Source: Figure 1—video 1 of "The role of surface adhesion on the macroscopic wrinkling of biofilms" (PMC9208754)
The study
The authors grow biofilms of the bacterium Pseudomonas aeruginosa in microfluidic channels under a constant flow of nutrient medium, and ask how growth and the properties of the surface they grow on affect the structure of the biofilm.

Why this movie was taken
It is part of the basic description of the biofilm under standard conditions. Wild-type strain PAO1 grows in a straight channel 500 µm wide, 100 µm high and 1.5 cm long, made of the silicone PDMS bonded to a glass slide. Dilute tryptone broth flows at a mean 1.7 mm/s, at 25 °C; the flow direction in the frame is not stated. Biofilm grows on the PDMS, with no significant growth on the glass. Single panel, phase contrast on an inverted microscope, 20x objective, no fluorescent marker: grey levels reflect optical differences, not a specific molecule. The movie covers 15 h; time-lapse images were taken every 5 min according to the methods, but no clock is printed and the biofilm's age at the first frame is not given. Scale bar 100 µm.

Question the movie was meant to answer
Does the structure of the biofilm change over these hours and, if so, how, where and when?

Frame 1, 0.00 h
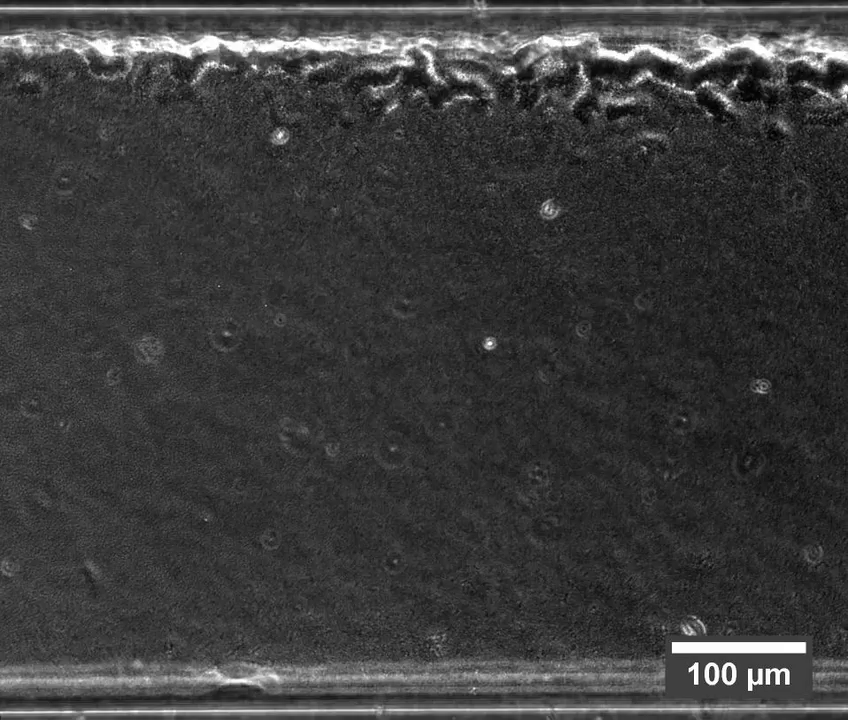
Pseudomonas aeruginosa is building a biofilm here: rod-shaped cells divide inside a matrix they secrete, known from other work on PAO1 to contain polysaccharides such as Psl and Pel, proteins and extracellular DNA. The matrix binds cells to one another and to the PDMS, so the colony behaves as a soft, cohesive sheet. Flowing broth feeds it and exerts shear along the channel. Because cells keep adding mass to a sheet that is fixed to the wall and confined at its sides, growth could build up in-plane compression; whether the sheet thickens, spreads, peels off or bends would then depend on its stiffness and adhesion. The movie tests whether its form changes, and where.

The biofilm is already in two states. Most of the channel width carries a fairly uniform, finely grained layer, probably a flat, attached film. Along one side wall, within roughly 70 µm, the biofilm forms sinuous, high-contrast ridges, more extensive toward one end of the view, with one faint isolated arc about 90 µm out, while the opposite wall shows only one small irregularity. These ridges are probably folds where the film has lifted or bent, though locally thicker growth could look similar in phase contrast. A single frame cannot show whether they are advancing.

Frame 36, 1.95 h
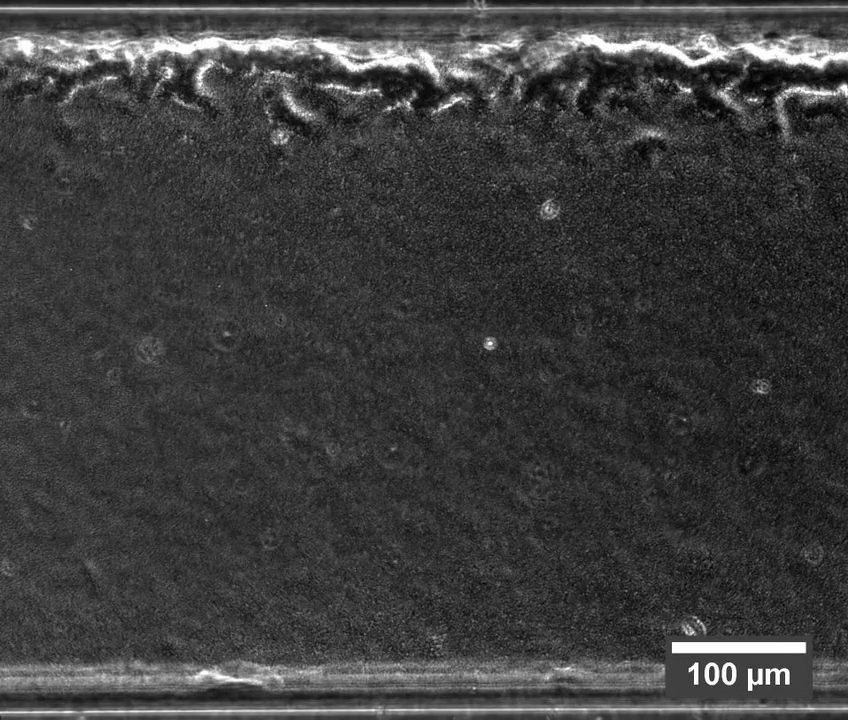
The folded strip along the side wall is actively reorganizing, while the sheet across most of the channel stays flat. In the less folded part of the strip, the biofilm raises a new short ridge by about 1 h, and it sharpens afterwards. At the other end, faint relief becomes a sharply bent ridge, and the isolated arc about 90 µm from the wall gains contrast in place. Some neighbouring ridges blur or merge, so the strip becomes more continuous without its inner edge advancing much.

These changes are gradual and the ridges stay traceable over tens of minutes, which favours slow bending of a cohesive sheet over flow-driven flapping or detachment. Cell growth is probably adding area that the confined sheet relieves by lifting off the PDMS, though uneven thickening remains possible. At the opposite wall, the small irregularity sharpens and a second faint one appears, so deformation may be starting there too. The flat film's fine grain gains about 40% in contrast without coarsening, perhaps because added cells roughen the layer at close to single-cell scale, although a focus change could contribute.

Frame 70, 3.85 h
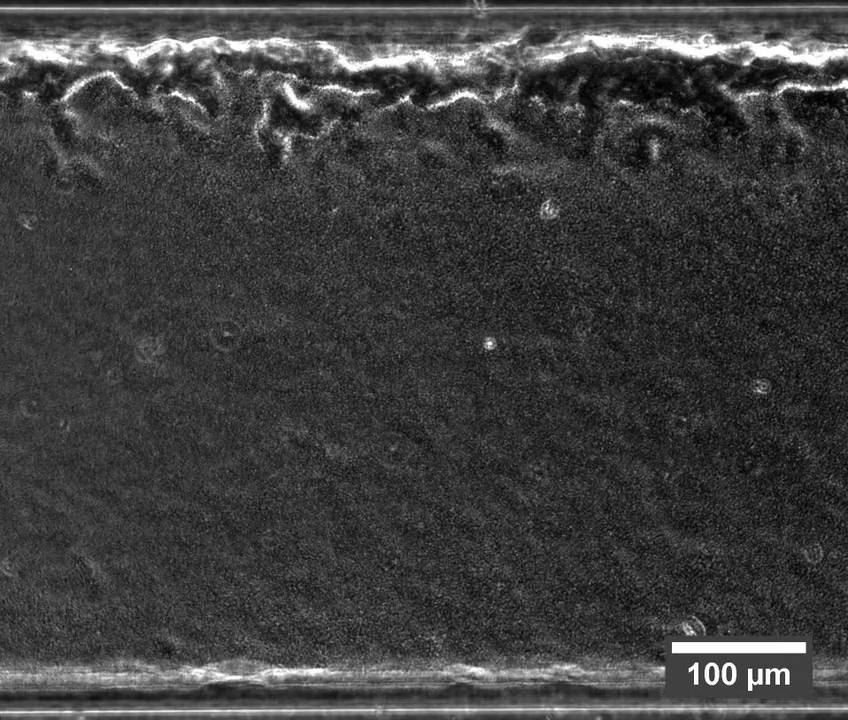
The deformed zone is now advancing into the flat film, mainly by starting new ridges ahead of the old ones rather than by sliding the existing ridges inward. Beyond an earlier arc, the biofilm raises a branched ridge that is faint at the start of this interval, about half formed by 2.7 h and clear by 3.4 h; nearby it links a short ridge into a forked network, and farther along another small arc rises from about 2.3 h. By 3.85 h the fork and the branched ridge reach roughly 105 to 120 µm from the side wall, so the inner edge that had held steady has moved. The isolated arc develops a short ridge across its centre and faint relief around it, as a small blister might if it lifted and then creased.

Nearer the wall, some small ridges fade while others join into longer bands, suggesting that folds merge as they deepen. Branching, connected relief fits compressive buckling better than patchy thickening, although phase contrast cannot measure height. Along the opposite wall, the irregularities lengthen and another appears, so deformation is developing at both margins. The centre stays flat, perhaps because compression there remains below the threshold for overcoming adhesion to the PDMS.

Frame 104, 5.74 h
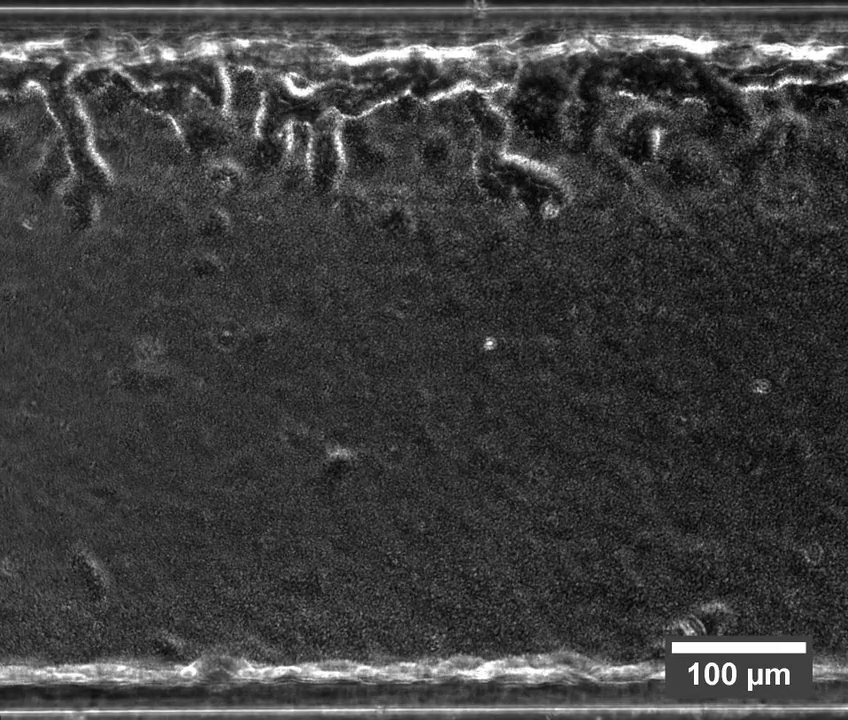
The biofilm is now extending folds from the side-wall zone toward mid-channel, roughly perpendicular to the wall. From about 4.5 h the branched ridge resolves into a dark band with two bright edges, probably the flanks of one fold. It lengthens until 5.74 h, its tip reaching about 150 µm from the wall. The forked network sends out similar parallel fingers, and farther along a faint ridge sharpens after 5.1 h.

This orientation suggests that the sheet is also compressed along the channel: a buckle forms across the direction of compression, so wall-parallel ridges probably relieved cross-channel stress and left axial stress for these fingers to release. Slow lengthening from existing tips fits progressive loss of adhesion to PDMS.

The film also raises small isolated spots ahead of the fingers by about 5.1 h, and one past mid-channel, about 320 µm from the folded wall, strengthens from about 4.5 h. These may be blisters starting at weak adhesion sites, so the centre is no longer wholly flat. At the opposite wall, the irregularities join into a nearly continuous band, and two arcs sharpen about 60 and 90 µm away from it, so separate lifting is also starting on that side.

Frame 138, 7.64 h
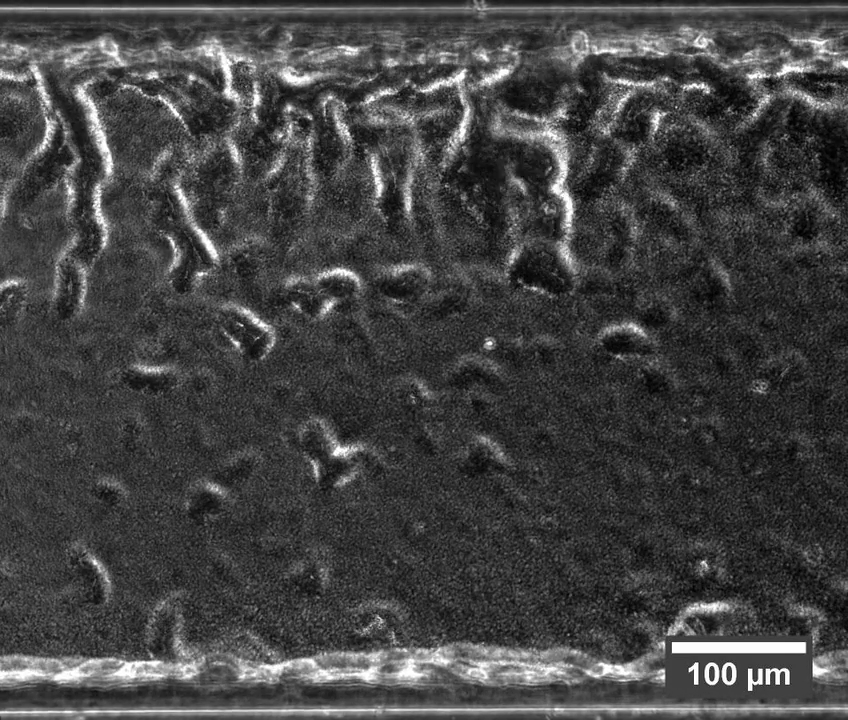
The sheet is now buckling across most of the channel width instead of only spreading from its margins. Until about 6.2 h change centres on the side-wall zone, which then adds another pair of fingers. From about 6.2 h the film raises faint, separate bumps through the formerly flat centre; they strengthen after 6.7 h, and many are sharp arcs by 7.64 h. They appear well ahead of the fingers and at scattered sites, so growth has probably brought compression close to threshold over the whole sheet, with weak adhesion to the PDMS setting where it lifts first. Microcolonies growing by division would hardly become creased, tens-of-micrometres structures within an hour.

The blister past mid-channel opens into a three-armed fold and the arcs point in various directions, which suggests compression along both axes. The fingers also lengthen: one reaches about 215 µm from the wall. The ridge that sharpened after 5.1 h advances differently: beyond its tip the film raises a separate blister about 55 µm wide, mostly between 7.36 and 7.53 h, and the ridge joins it by 7.64 h, ending in a rounded lobe. At the opposite wall, new arcs rise beside the band.

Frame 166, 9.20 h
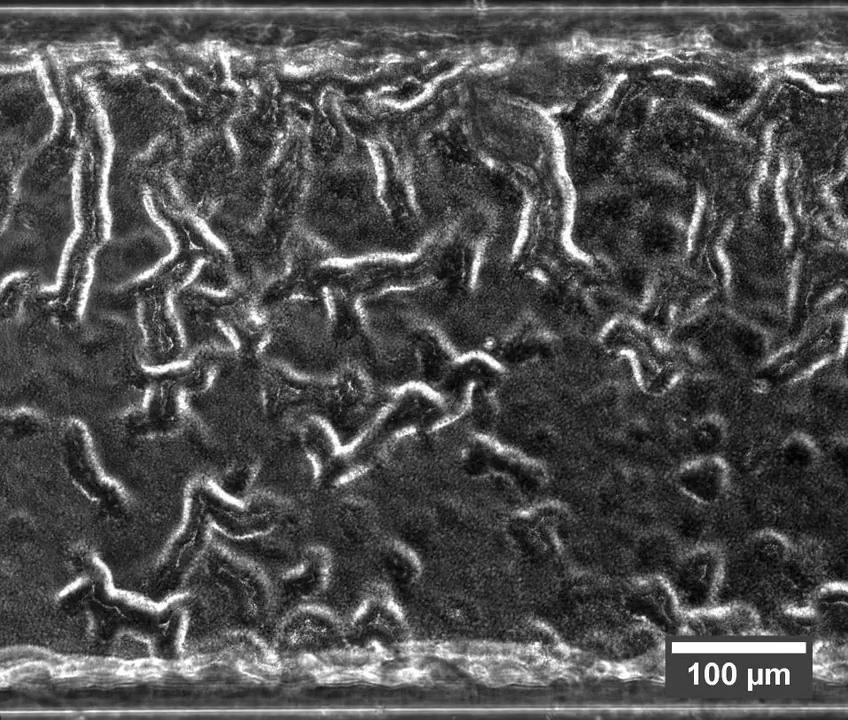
The sheet is now joining its scattered blisters into a network of folds, so buckling is shifting from starting at new sites to lengthening and linking. Near mid-channel, a blister that rose by about 7.9 h bridges the three-armed fold and a neighbouring arc by about 8.5 h, forming a zigzag about 160 µm long. Near the opposite wall, two arcs connect by about 8.5 h, and another fold gets longer by merging with an adjacent bump after that. Beside it, a faint blister lengthens into a curved fold about 65 µm long within one imaging interval just before 9.20 h, too fast for growth alone and so probably a release of stored compression. A raised edge probably concentrates stress and peels the film from the PDMS at its tip, steering folds toward already lifted spots.

The longest finger stops near 215 µm and straightens, perhaps because neighbouring folds have relieved the stress driving it; a nearby finger advances by joining blisters ahead. Its width stays near 22 µm, as expected if thickness and stiffness set it. The zigzags and varied orientations support compression along both axes. Flat film persists between folds, and toward one end of the view many blisters remain separate, so buckling is not yet uniform.

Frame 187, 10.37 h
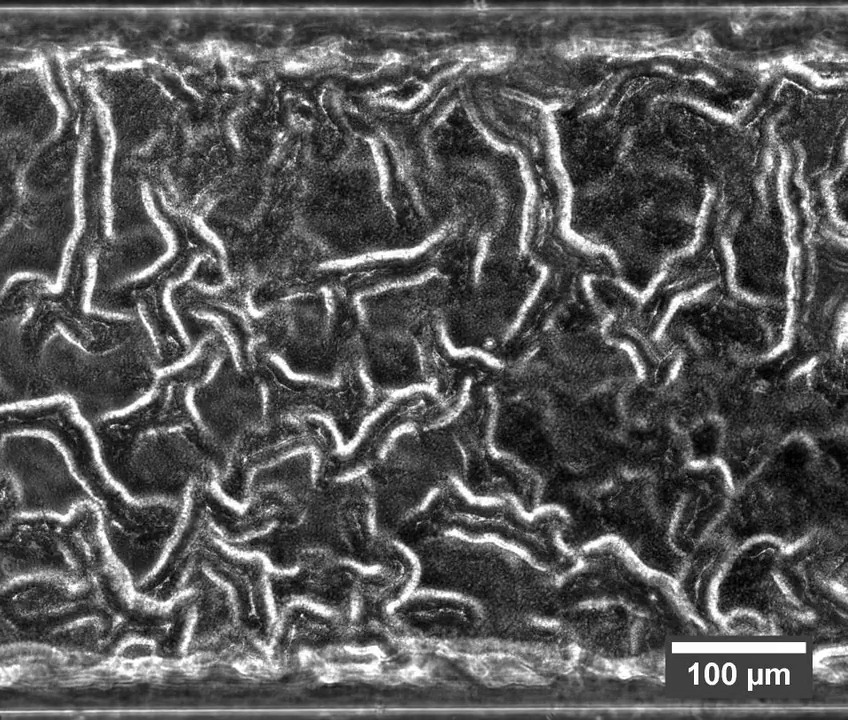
The sheet is now linking its separate folds into a connected network that spans the channel, partly in rapid bursts. Between 9.37 and 9.48 h, an arc past mid-channel fuses with a small blister at the edge of the view and lengthens at its other end, growing from about 80 to more than 150 µm. The largest burst comes between 10.20 and 10.32 h: beside the opposite wall, a bundle of folds up to about 75 µm long, running mostly along the wall, rises from nearly flat film within one imaging interval. Cell division alone is too slow for that, so the film was probably already compressed and released stored stress as its bond to the PDMS failed.

Elsewhere near that wall, a fold lengthens inward and meets a growing blister by 9.81 h, forming a chain about 200 µm long. A nearby blister narrows and dims meanwhile, as expected if its neighbour relieved the local compression. From 9.98 h, a diagonal ridge bridges the side-wall folds and the zigzag that grew from the three-armed fold, nearly completing a wall-to-wall chain. The longest finger does not advance straight but turns and branches at its tip by 9.81 h. A lagging patch stays mostly unfolded, though one of its blisters elongates after 10.15 h.

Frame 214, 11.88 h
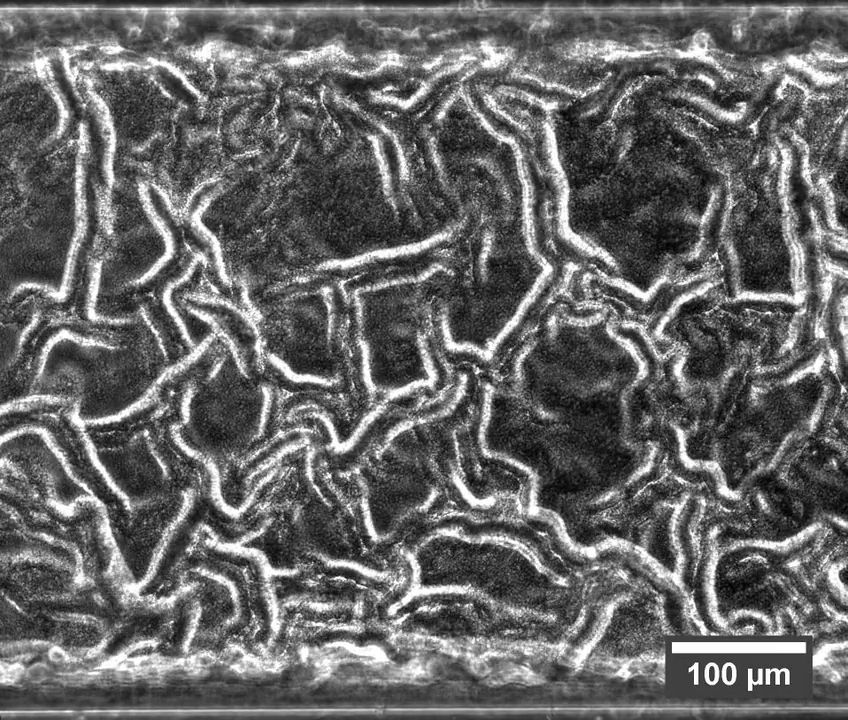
The sheet is now closing its folds into a mesh, and the lagging patch has caught up. There, an elongating blister develops into a fold with two parallel flanks by 10.87 h. Scattered faint relief then sharpens and links more slowly, until by 11.88 h folds largely enclose a still-flat area about 110 by 170 µm. The patch was therefore delayed rather than unable to buckle, perhaps because growth was slower or adhesion stronger there.

Elsewhere, the sheet adds cross-links: by 11.15 h, a short straight fold ties together two wall-perpendicular folds beside the lagging patch, and another closes the gap between the diagonal ridge and the zigzag. Beside the opposite wall, a fold appears by 10.87 h and then bridges the wall and an older fold. Several new links meet older folds nearly at right angles, as expected if a fold relieves compression across itself but not along its length. Most older folds shift by only a few micrometres, so continued growth probably feeds new links and deeper folds while the enclosed areas stay attached to the PDMS.

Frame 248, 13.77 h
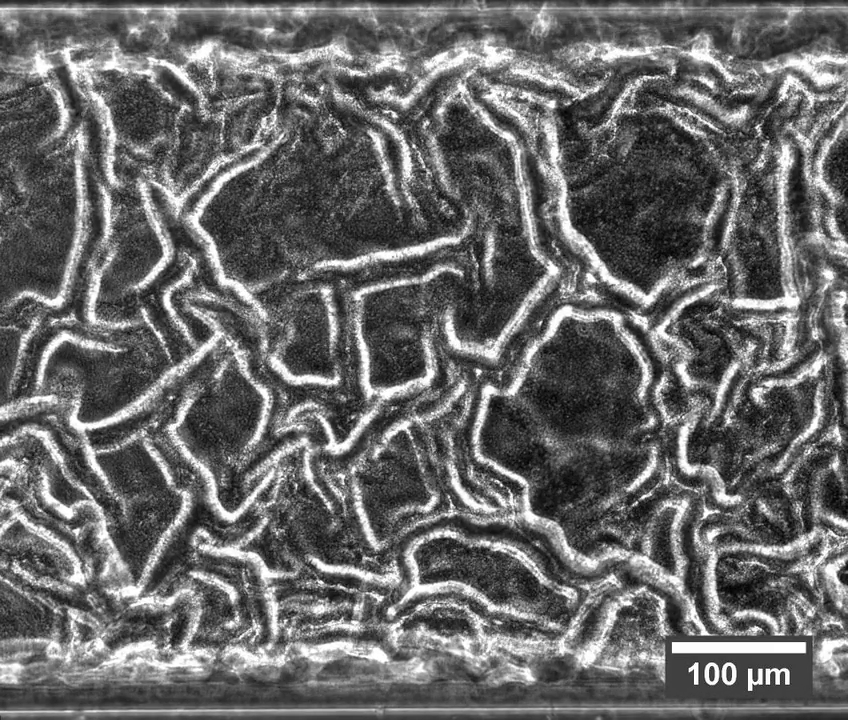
The sheet is now mainly maturing the mesh it built: most long folds keep their positions, while growth closes gaps and adds short folds inside the meshes. Around the flat area in the lagging patch, separate arcs join across one side by 12.83 h and sharpen into a smooth, nearly continuous rim. A spur that had begun to cross this area dims by about 13.16 h, as expected if the deepening rim relieved compression inside it. Only faint, broad relief then remains there, so most of the area is probably still attached to the PDMS.

Elsewhere, a forked fold extends one arm about 60 µm toward the nearer side wall, mostly by 13.16 h, crossing formerly faint relief. In narrower meshes, closely spaced ridges sharpen beside older folds, including a short one in the lagging patch by 12.83 h. Continued growth is therefore probably still adding compression, but the existing folds now seem to absorb much of it.

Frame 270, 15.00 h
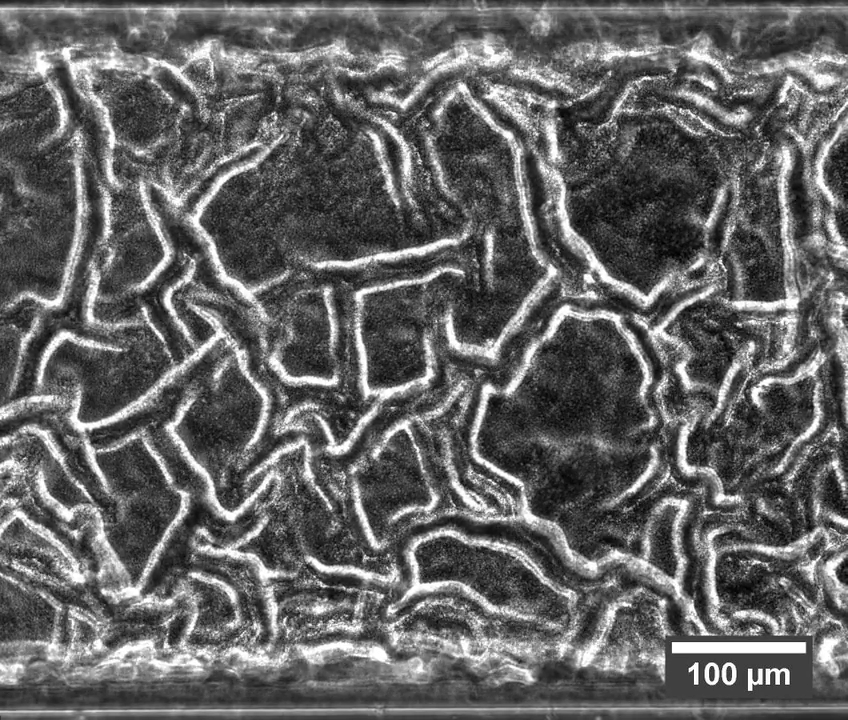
The biofilm has nearly stopped changing its fold pattern. Over more than an hour the long folds keep their positions to within about 1 µm, along with their junctions and widths, whereas at about 10.3 h a whole bundle of folds rose within one imaging interval. The large enclosed area raises no new fold: the faint band across it persists without sharpening, so the film there probably stays attached and below its buckling threshold. Only small adjustments continue: one segment of the rim of this area shifts outward by about 3 µm, and fine parallel ridges become slightly clearer in a crowded mesh beside the short straight link in the formerly lagging patch.

Existing folds have probably relieved most of the in-plane compression and now take up added area by deepening, which phase contrast cannot measure. Slower growth could give the same plateau. The network stays in place under flow with no visible detachment, so it is still anchored and cohesive. Over 15 h, then, a mostly flat film wrinkled from its margins, buckled across its centre, and linked into a channel-spanning mesh that now persists.

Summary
*Pseudomonas aeruginosa* cells grow inside a secreted matrix that binds them into a cohesive sheet on the PDMS. Growth adds area to a sheet held by adhesion and side walls, so compression probably builds until the sheet buckles and locally peels off. In *Vibrio cholerae* biofilms on agar, growth mismatch is known to cause wrinkles and then lifted blisters that merge (PMC6453567).

At 0 h the film is flat except for folds along one side wall. That zone reorganizes, then advances from about 2.3 h by starting new ridges ahead of old ones. From 4.5 h, folds extend toward mid-channel, and the opposite margin also deforms. From about 6.2 h the film raises scattered blisters through the centre, many of which become creased arcs by 7.64 h. Between 8 and 12 h the folds lengthen, branch and link, in several rapid bursts with the largest at 10.2 to 10.3 h, into a channel-spanning mesh. A lagging patch catches up by 11.88 h. Afterwards growth mostly closes gaps, and over the last hour the pattern is nearly stable, with no visible large-scale detachment.

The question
Yes: the biofilm changes from a mostly flat film into a connected network of folds. Deformation begins at the margins, more strongly at one wall (0.00 and 3.85 h), appears across the centre between about 6.2 and 7.6 h, forms separate and partly joined folds by 9.20 h, and makes a mesh by 11.88 h that largely persists at 15.00 h.

The movie answers whether, how, where and when clearly for in-plane structure in this field. It answers the mechanism only partly: bending, branching, linking and sudden jumps favour growth-driven buckling, but stress, height and adhesion were not measured. Times are relative to an unknown biofilm age.

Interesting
1. The two margins differ: one wall is already folded at 0 h, while the other lags by hours. Thicker biofilm, faster growth or weaker adhesion at the first wall could explain this. The asymmetry is certain here, its cause is not. Replicate channels, confocal thickness maps and reversed flow would test it.

2. Several folds grew in jumps. Just before 9.2 h a fold about 65 µm long appeared within one imaging interval, and between 10.20 and 10.32 h a whole bundle rose beside the opposite wall. The flat film changed no more than usual in that last interval, so a gap in imaging is unlikely. The sheet probably stores elastic stress and releases it when adhesion fails. I am moderately sure. Imaging every few seconds with embedded beads, and varying PDMS adhesion or using matrix mutants, would test this.

3. Most mature folds have paired edges and a fairly constant width (about 22 µm in one followed from 7.6 to 15 h), and they enclose flat areas. Folds may be hollow ridges whose width is set by sheet thickness and stiffness, perhaps carrying fluid beneath the biofilm. In another movie of this study, fast motion is confined to a connected network between still areas of film, which fits open channels, and an empty space has been seen under a blister of *V. cholerae* (PMC6453567). For the folds here hollowness remains probable, not shown, because phase halos can also give paired edges. Confocal sections of fluorescent cells, with a dye in the medium, would show whether cavities exist and connect.

